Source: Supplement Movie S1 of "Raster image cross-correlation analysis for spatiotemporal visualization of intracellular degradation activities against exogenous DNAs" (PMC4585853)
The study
The authors inject fluorescent DNA into the cytoplasm of living cultured cells and use image correlation (ccRICS) to ask when and where it stays intact or is cut, comparing MEF and HEK293 cells.

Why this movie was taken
It is the MEF (mouse embryonic fibroblast) recording. A linear 30-bp double-stranded DNA, with ATTO488 (green channel) on one 5′ end and ATTO647N (red channel) on the other, was microinjected into the cytoplasm of an interphase cell. Left: confocal image, green and red merged. Right: map, in square blocks, of relative cross-correlation amplitude (RCA), the fraction of DNA carrying both dyes, with brightness set by fluorescence intensity. The text implies red means higher RCA and blue lower; no colour bar is shown. Correlations were averaged over 10 frames. About 0.6 min per frame; the clock runs from 0.0 to 22.3 min, with zero apparently just after injection. Scale bar 5 µm. Structures are not labelled.

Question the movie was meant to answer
Do the location of the fluorescence and the RCA of the injected DNA change over time in this cell, and if so where and how fast?

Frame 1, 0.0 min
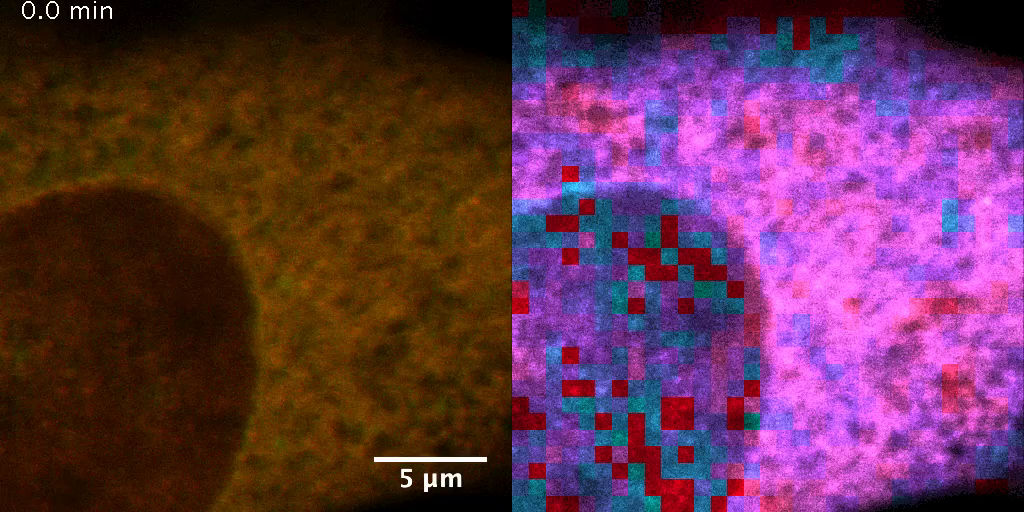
This mouse embryonic fibroblast is handling foreign DNA placed directly in its cytosol, bypassing endocytosis. Cytosolic DNA is normally a danger sign: in mammalian cells, sensors such as cGAS detect it and nucleases such as TREX1, a 3′ exonuclease, remove it. The 30-bp duplex reports its own integrity because ATTO488 and ATTO647N sit at opposite ends. While it is intact the dyes diffuse together and RCA is high; a cut through the duplex, or enough strand trimming to make it fall apart, lets them diffuse separately and RCA falls. Dye location alone cannot distinguish intact DNA from fragments.

At the start, the DNA has already spread through the cytosol, with both dyes filling it around small dark gaps, probably organelles that exclude it. Most cytosolic blocks share a fairly even RCA toward the higher end, suggesting that much of the DNA is still double-labelled. The large oval nucleus is much dimmer, so little DNA has accumulated there. At about 20 kDa the duplex is small enough in principle to pass nuclear pores, but in TREX1-deficient human fibroblasts a similar 30-bp duplex left the nucleus dark for an hour, perhaps because undegraded duplex does not enter [PMC4895045]. The faint nuclear signal leans toward ATTO647N, possibly from fragments, free dye or background. Nuclear RCA varies from block to block, from low through intermediate to an extreme value in about a fifth of them, as expected when signal is weak, so nuclear integrity cannot yet be judged.

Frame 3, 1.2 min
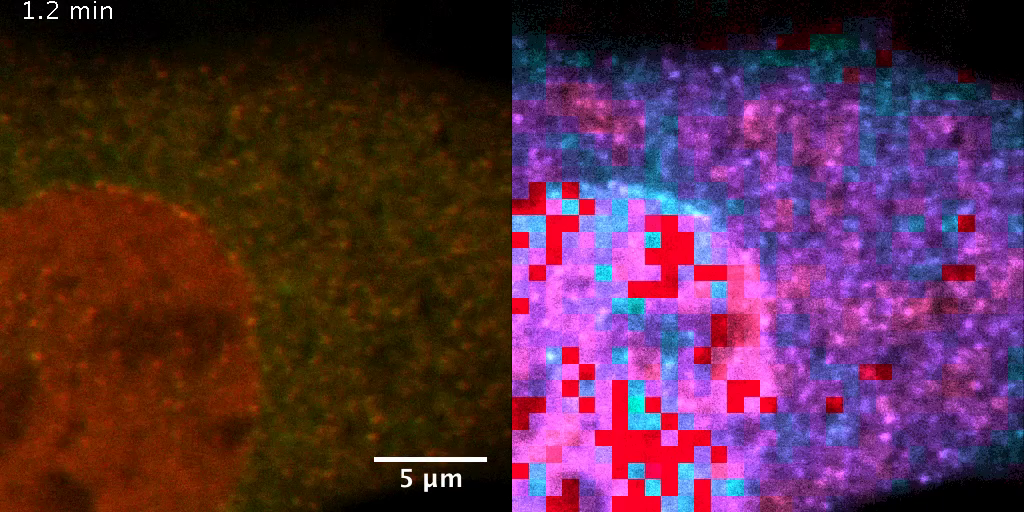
Material carrying ATTO647N is rapidly entering the nucleus as the cytosol empties. Within 1.2 min the nuclear ATTO647N signal roughly doubles and overtakes the cytosol, already rising by 0.6 min, so the faint early nuclear signal was probably the start of this entry. Such speed fits diffusion through nuclear pores, with binding inside probably retaining the material; in other cells, injected 30-nucleotide single strands accumulate rapidly in the nucleus and are held there by RPA and Rad51 [PMC4895045]. Dark patches, probably nucleoli, take up less.

The two ends do not redistribute equally: the nucleus is dominated by ATTO647N, while the remaining cytosol leans slightly toward ATTO488 compared with the start. That suggests some duplexes have already been cut or trimmed, though dye-specific binding or quenching could contribute. Cytosolic RCA is patchily lower, consistent with cleavage. In the nucleus about half the blocks now read as high as the cytosol and about a quarter take the extreme value. A minority of double-labelled DNA may have entered too, but the two ends are so unequal there that I would not read these values as mostly intact duplex.

Puncta, most already richer in ATTO647N, emerge in the cytosol and along the nuclear rim, perhaps bound DNA or dye unmasked as the diffuse pool fades. The upper nuclear rim reads low, so much of what gathers there is probably not intact duplex.

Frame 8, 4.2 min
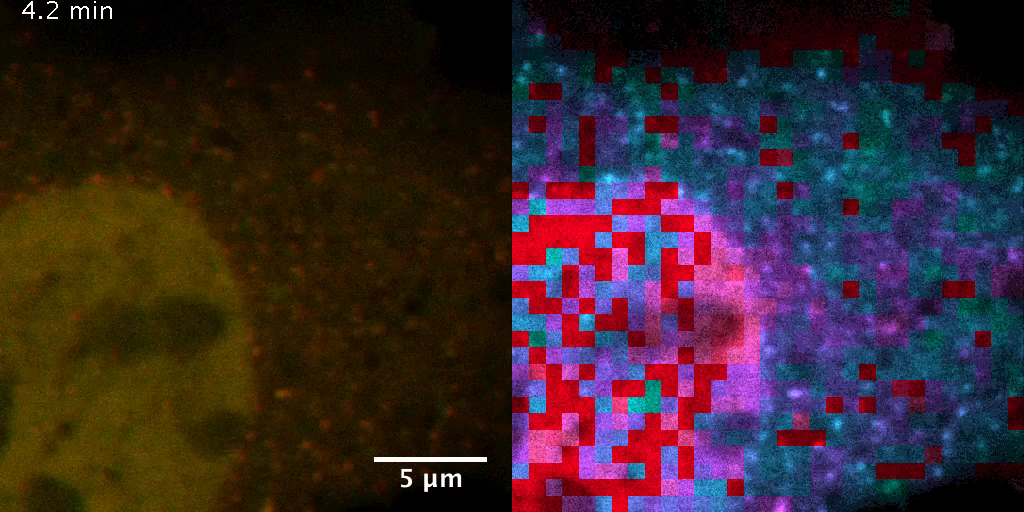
The cell is separating the two ends of the DNA across the cytosol. RCA falls there over these 3 min, first toward the upper cell margin and then deeper in, until about half the blocks away from the nucleus read low; a zone beside the nucleus holds intermediate values longer. Ongoing nuclease cleavage or trimming is the likely cause, though selective loss of intact duplex would also lower RCA. In human fibroblasts, cross-correlation of a similar dual-labelled duplex fell by 70% within a few minutes, and more slowly without functional TREX1 [PMC4895045].

ATTO488 now follows ATTO647N into the nucleus, rising by about half and mostly by 3.6 min, as diffuse cytosolic ATTO488 drains. Nuclear ATTO647N dims by about a third meanwhile, through exit or bleaching. This staggered entry fits separate fragments better than intact duplex, so both dyes in the nucleus do not prove integrity. The probable nucleoli exclude this material more sharply. Cytosolic and rim puncta still favour ATTO647N, perhaps because this hydrophobic dye sticks to membranes.

Inside the nucleus, high RCA readings give way to extreme ones, except for a steadier high band just inside the border facing the wide cytoplasm. Scarce ATTO488 no longer explains the extremes; similar blocks beyond the cell edge suggest unreliable correlation estimates. The high band could hold some double-labelled DNA, but this map alone cannot show it.

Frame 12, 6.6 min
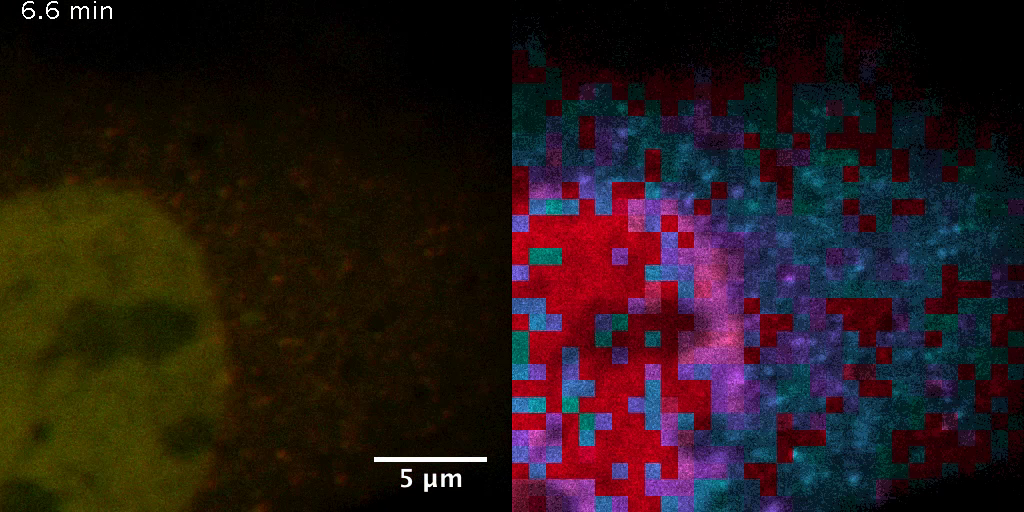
The cytosol keeps losing double-labelled DNA. Intermediate RCA, which reached far beyond the nucleus at 4.2 min, gives way to low values and by about 6 min survives mainly beside the nucleus. Nucleases are probably still working through what remains, but blocks at the extreme value also multiply as the cytosol dims, so the estimates there are becoming less trustworthy.

The nucleus holds its ATTO488 nearly steady while ATTO647N falls by about a fifth, tipping the mix toward ATTO488. Unequal loss of the two ends supports separated fragments, although faster bleaching of ATTO647N would look the same.

The nucleus, with its probable nucleoli, shifts about 1 µm, and the cytosolic puncta move with it by a similar distance in the same direction. The whole visible cell is therefore moving, or the stage is drifting, rather than the nucleus being pulled through the cytoplasm. A moving edge changes both dyes together, so the intermediate to high RCA along this nuclear border may partly reflect motion, although the band just inside the border was already there before the shift began. Extreme values now fill most of the interior, and I would not read them as intact DNA.

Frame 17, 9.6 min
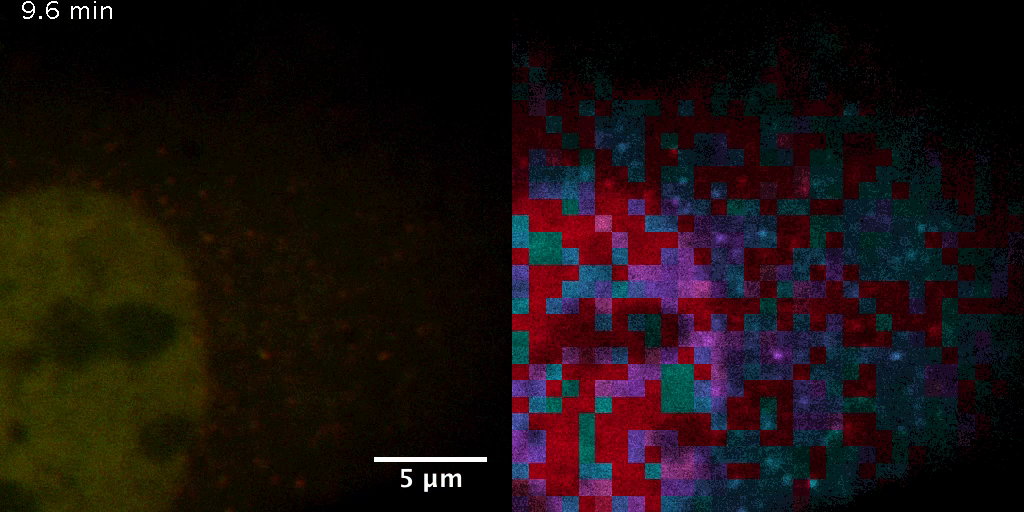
The cell has lost most of the diffuse labelled DNA from its cytosol, which is down to roughly a quarter of its starting brightness, and the nucleus remains the main reservoir of both dyes. Where cytosolic RCA is still readable it stays low, so intact duplex is not recovering. The nuclear dye also dims gradually without the cytosol brightening, which fits photobleaching better than simple export, though leakage and dilution could contribute. ATTO647N no longer falls faster than ATTO488; each drops by a little under a fifth.

The zone of intermediate to high RCA along the nuclear border narrows and weakens. Further loss of double-labelled DNA is plausible, but nucleus and cytosolic puncta shift together by almost another 1 µm and fading fluorescence weakens the estimates. Because the zone declines while the movement continues, motion alone is a less convincing source of its signal.

Inside the nucleus, blocks switch between extreme and low values, supporting unreliable correlation rather than patches of intact DNA. Cytosolic puncta dim and thin out, mostly away from the nucleus; those remaining still favour ATTO647N, consistent with slowly lost, bound or trapped dye.

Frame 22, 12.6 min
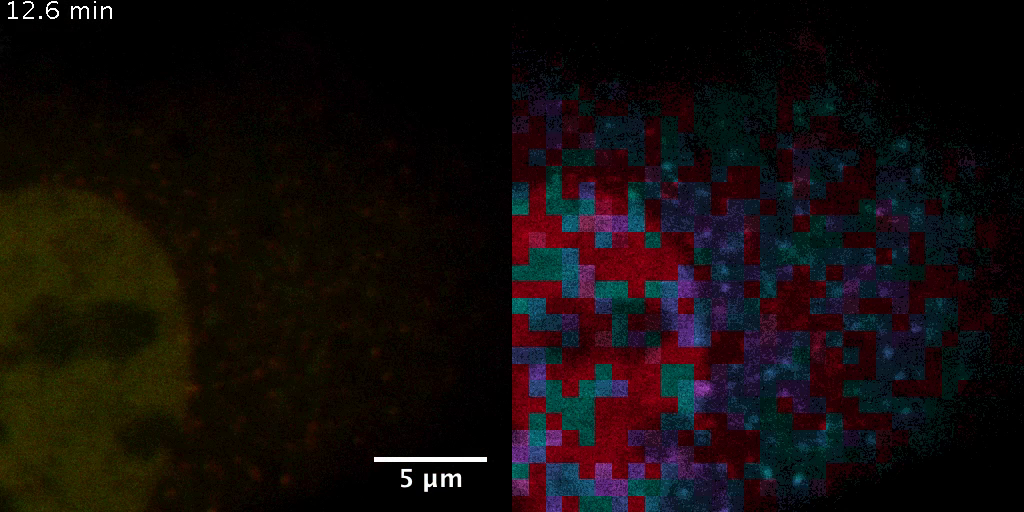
The cell shows no new relocation of DNA; it is slowly losing what signal remains. The nucleus keeps most of the dye and its mix of ends barely changes, while both dim together by about a fifth without the cytosol brightening. That still fits bleaching with some possible leakage. The probable nucleoli still exclude the labelled material, so it is not gradually moving into them.

Intermediate RCA beside the nucleus persists as a patchy strip about 2 µm wide, in which a third to a half of the blocks still read intermediate or higher. The cell shifts only about 0.6 µm, nucleus and cytosolic puncta together, so a strip that keeps its place beside the nucleus could be either cytoplasm with a little double-labelled DNA or an effect of the moving border. Its persistence therefore cannot be read simply as the last intact duplex.

Farther out, readable cytosol stays mostly low, with scattered intermediate blocks that flicker, giving no convincing sign of recovery. ATTO647N-rich puncta persist but are fainter, consistent with bound or trapped dye outlasting the diffuse pool.

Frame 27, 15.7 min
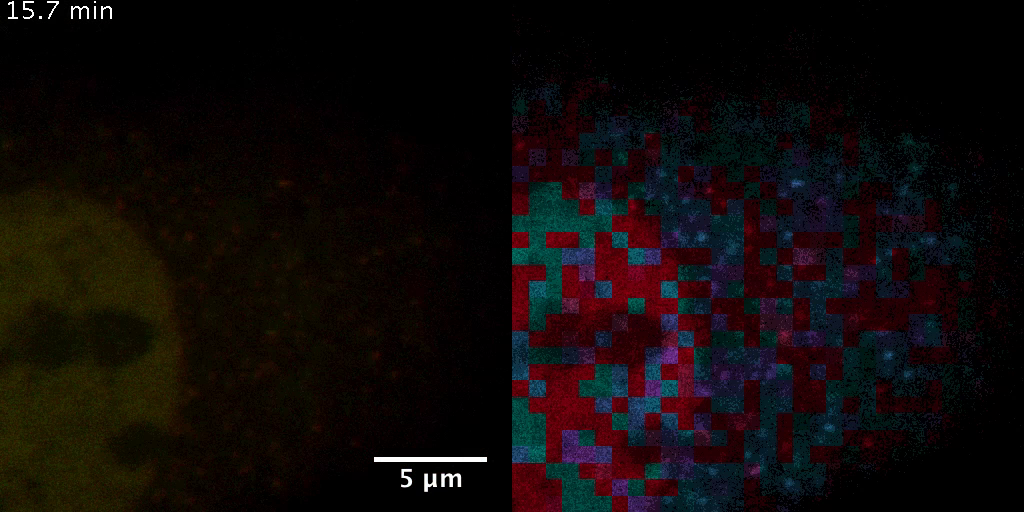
The cell has finished its fast redistribution of the DNA label and is now only losing signal slowly. The nucleus still holds most of both dyes, at nearly the same mix, and both fade slightly while the cytosol also dims. Bleaching remains the likeliest cause, though slow leakage could be hidden beneath it. The probable nucleoli stay dark, so they are still not taking up label.

The intermediate RCA beside the nucleus breaks into scattered blocks among low and extreme ones. The shift of the cell nearly stops: the nuclear border moves only 0.3 to 0.4 µm and the cytosolic puncta hardly at all. Some intermediate blocks lie out in this nearly still cytoplasm, where motion explains them poorly. They could be a small double-labelled remnant, but they flicker too much to show it.

Inside the nucleus, a low-RCA patch persists for over a minute near the upper border, yet extreme values spread across the dye-poor nucleoli, so neither reliably maps cleavage. ATTO647N-rich puncta fade further, including along the nuclear rim.

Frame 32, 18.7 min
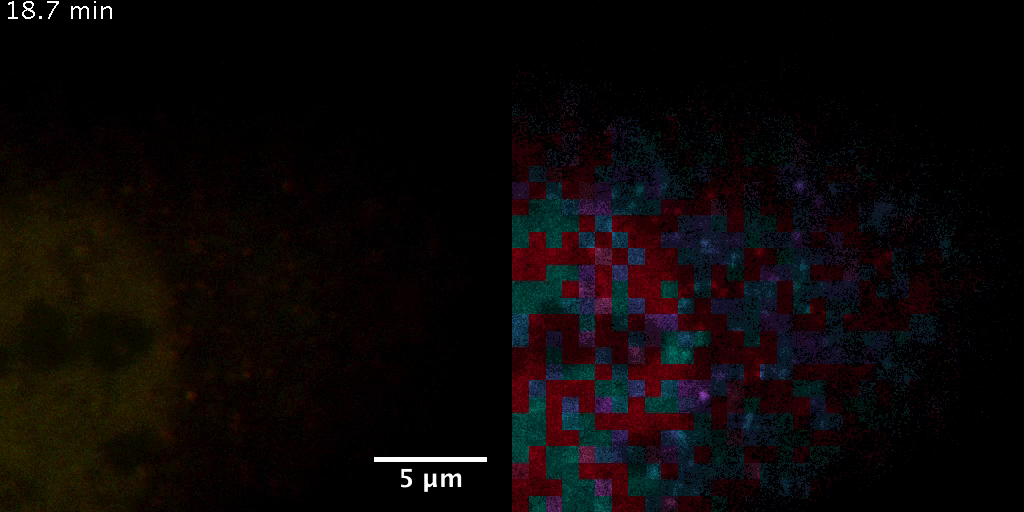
The cell shows no new movement of DNA; the nucleus still holds both dyes and its probable nucleoli still exclude them. Nucleus and cytoplasm have almost stopped shifting.

Fading is slow until about 17.5 min, then quickens. By 18.7 min the nuclear border and nucleoli blur, puncta appear over the nucleus and the visible cytosol draws in from the margin. ATTO488 falls more than ATTO647N, by about a quarter against a sixth in the nucleus, so the mix leans slightly toward ATTO647N. Together these suggest that the optical section has shifted toward the top or bottom of the cell, with puncta just outside the nuclear envelope coming into view; focus can affect the two dyes unequally. The late dimming is therefore probably not just bleaching, and need not mean faster export or degradation; a change in cell shape could look similar.

Inside the nucleus, low-RCA blocks break up the extreme ones somewhat more, while the low patch near the upper border persists. Nuclear cleavage is possible, but dimmer signal and a moving focus could produce the same mixture. Cytosolic RCA shows no convincing recovery.

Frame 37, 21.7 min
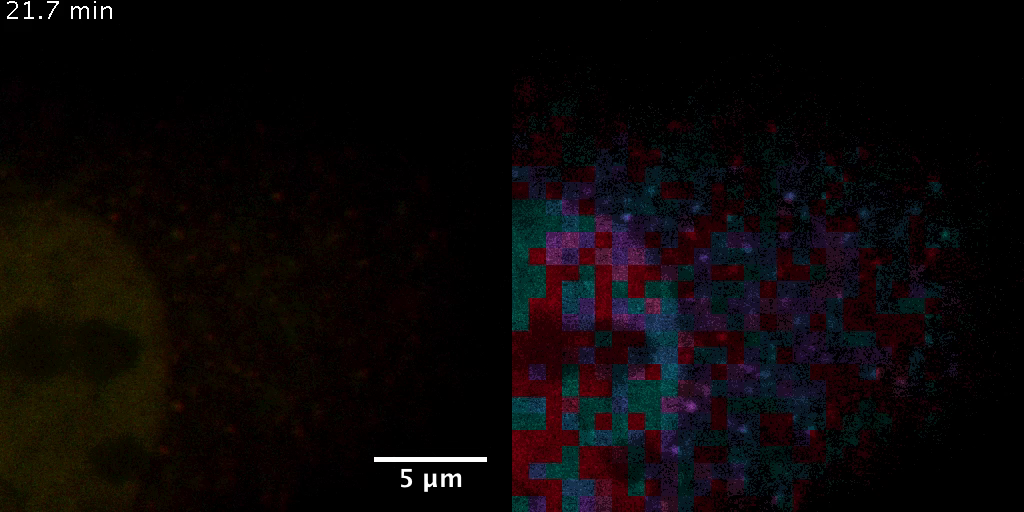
The cell still holds its remaining label mainly in the nucleus, with no new relocation. By 19.9 min the nuclear border and probable nucleoli are crisp again and cytosolic puncta reappear out toward the margin. By 20.5 min the nucleus also brightens, by about a tenth in ATTO647N and a fifth in ATTO488, and then holds nearly steady. Bleached or degraded label would not come back, so this supports a temporary focus shift at 18.7 min. The recovery is only partial, especially for ATTO488, so some real fading or a slightly different focal plane remains. The nucleoli still exclude both dyes. Nucleus and cytosolic puncta shift together by about another 0.5 µm, so the movement of the cell had paused rather than ended.

From about 20 min, many blocks along the nuclear border read low, which could mean little intact duplex there, but these values are as unstable as the rest of the nuclear map. Intermediate blocks become commoner in the cytosol, rising from under a third to nearly half, and beneath the upper nuclear border. I would not call this recovery: the signal is very weak, and refocusing and motion change both dyes together, which can raise their correlation. The reappearing ATTO647N-rich puncta were probably out of focus, not lost, consistent with a lasting bound or trapped pool.

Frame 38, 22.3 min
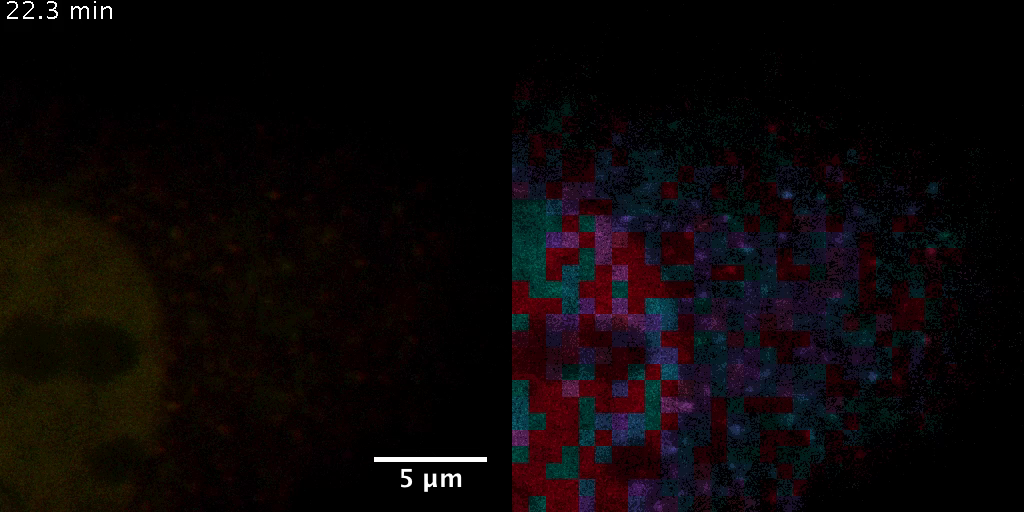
The cell makes no visible new move with the DNA in this last 0.6 min. The nucleus still holds most of both dyes at nearly the same mix, its probable nucleoli still exclude them, and ATTO647N-leaning puncta remain in the cytosol.

Only the RCA map changes, and too erratically to be biology. Nuclear blocks flip both to and from the extreme value, much as they do at every step. The net gain is largest along the nuclear border and beneath the upper border, where the low-reading edge breaks up. The low patch in the upper nucleus persists, and the cytosol stays a mix of low, intermediate and extreme blocks.

Overall, the firmest evidence for cleavage or trimming is the early minutes, when cytosolic RCA fell and the two ends entered the nucleus at different times. Late nuclear integrity remains unresolved.

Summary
This fibroblast clears foreign 30-bp DNA from its cytosol within minutes. An intact duplex carries ATTO488 and ATTO647N together, giving high RCA; cleavage, or trimming until the strands separate, lets the ends diffuse apart.

At 0.0 min the DNA fills the cytosol at fairly high RCA, and the nucleus is dim. By 1.2 min ATTO647N material has entered the nucleus while the remaining cytosol leans slightly toward ATTO488. By 4.2 min ATTO488 has followed, the nucleus is the main reservoir, and cytosolic RCA has fallen. Intermediate RCA survives mainly beside the nucleus by about 6.6 min, persists there as a patchy strip to about 12.6 min, then breaks up.

From about 9.6 min the cell mostly loses signal slowly, probably through bleaching with possible leakage. Nucleus and cytosolic puncta shift together, roughly 4 µm in all, so the cell or stage moved rather than the nucleus alone. Probable nucleoli stay dark. Faster dimming at 18.7 min partly reverses, consistent with a temporary focus shift. Cytosolic nucleases are the likely cause of the early RCA loss, but no enzyme is seen directly. In human fibroblasts, a similar duplex lost 70% of its cross-correlation within a few minutes, and more slowly without functional TREX1 [PMC4895045].

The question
The movie answers it partly. Location changes clearly: fluorescence moves from cytosol to nucleus, starting by 0.6 min and largely complete by 4.2 min, as the 0.0, 1.2 and 4.2 min frames show. Cytosolic RCA also falls clearly over those minutes, first toward the upper margin and later near the nucleus (4.2 and 6.6 min). Afterwards readable cytosol stays mostly low, with flickering intermediate blocks and no convincing recovery (9.6 to 22.3 min).

The companion HEK293 recording is a useful contrast. There cytosolic RCA stays high and the nucleus stays much darker than the cytosol over at least 9.6 min, while both dyes fade. If its settings match, neither fading nor imaging alone explains the fibroblast's RCA loss, and nuclear entry goes with degradation.

The movie does not settle whether nuclear DNA is intact. Many nuclear blocks read high early, then flip between extreme and low values, and similar extremes occur beyond the cell. One cell without an uncuttable-DNA control cannot give a degradation rate.

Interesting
1. ATTO647N enters the nucleus before ATTO488 (1.2 versus 4.2 min). Fragments may differ in size or binding, or the dyes themselves may behave differently. I am confident of the order, not the cause. Swapping the dyes, injecting free dyes, and using nuclease-resistant DNA would test this.

2. The nucleus stays brighter than the cytosol, while probable nucleoli exclude the label. Passive diffusion alone should roughly equalise it, so nuclear binding probably retains it. RPA and Rad51, which hold injected single strands in the nucleus of other cells [PMC4895045], are candidates if strands have separated; the partner here is unknown. Depleting RPA and Rad51, with photobleaching recovery and a nucleolar marker, would test this.

3. ATTO647N-leaning puncta persist in the cytosol and along the nuclear rim as the diffuse pool fades. They could be membrane-bound dye, trapped fragments, or DNA bound by cytosolic proteins. ATTO647N is hydrophobic and prone to non-specific binding [PMC3774629]. Their persistence is fairly clear; their identity is open. Dye-swapped DNA, organelle markers and labelled cGAS or TREX1 could separate these possibilities.

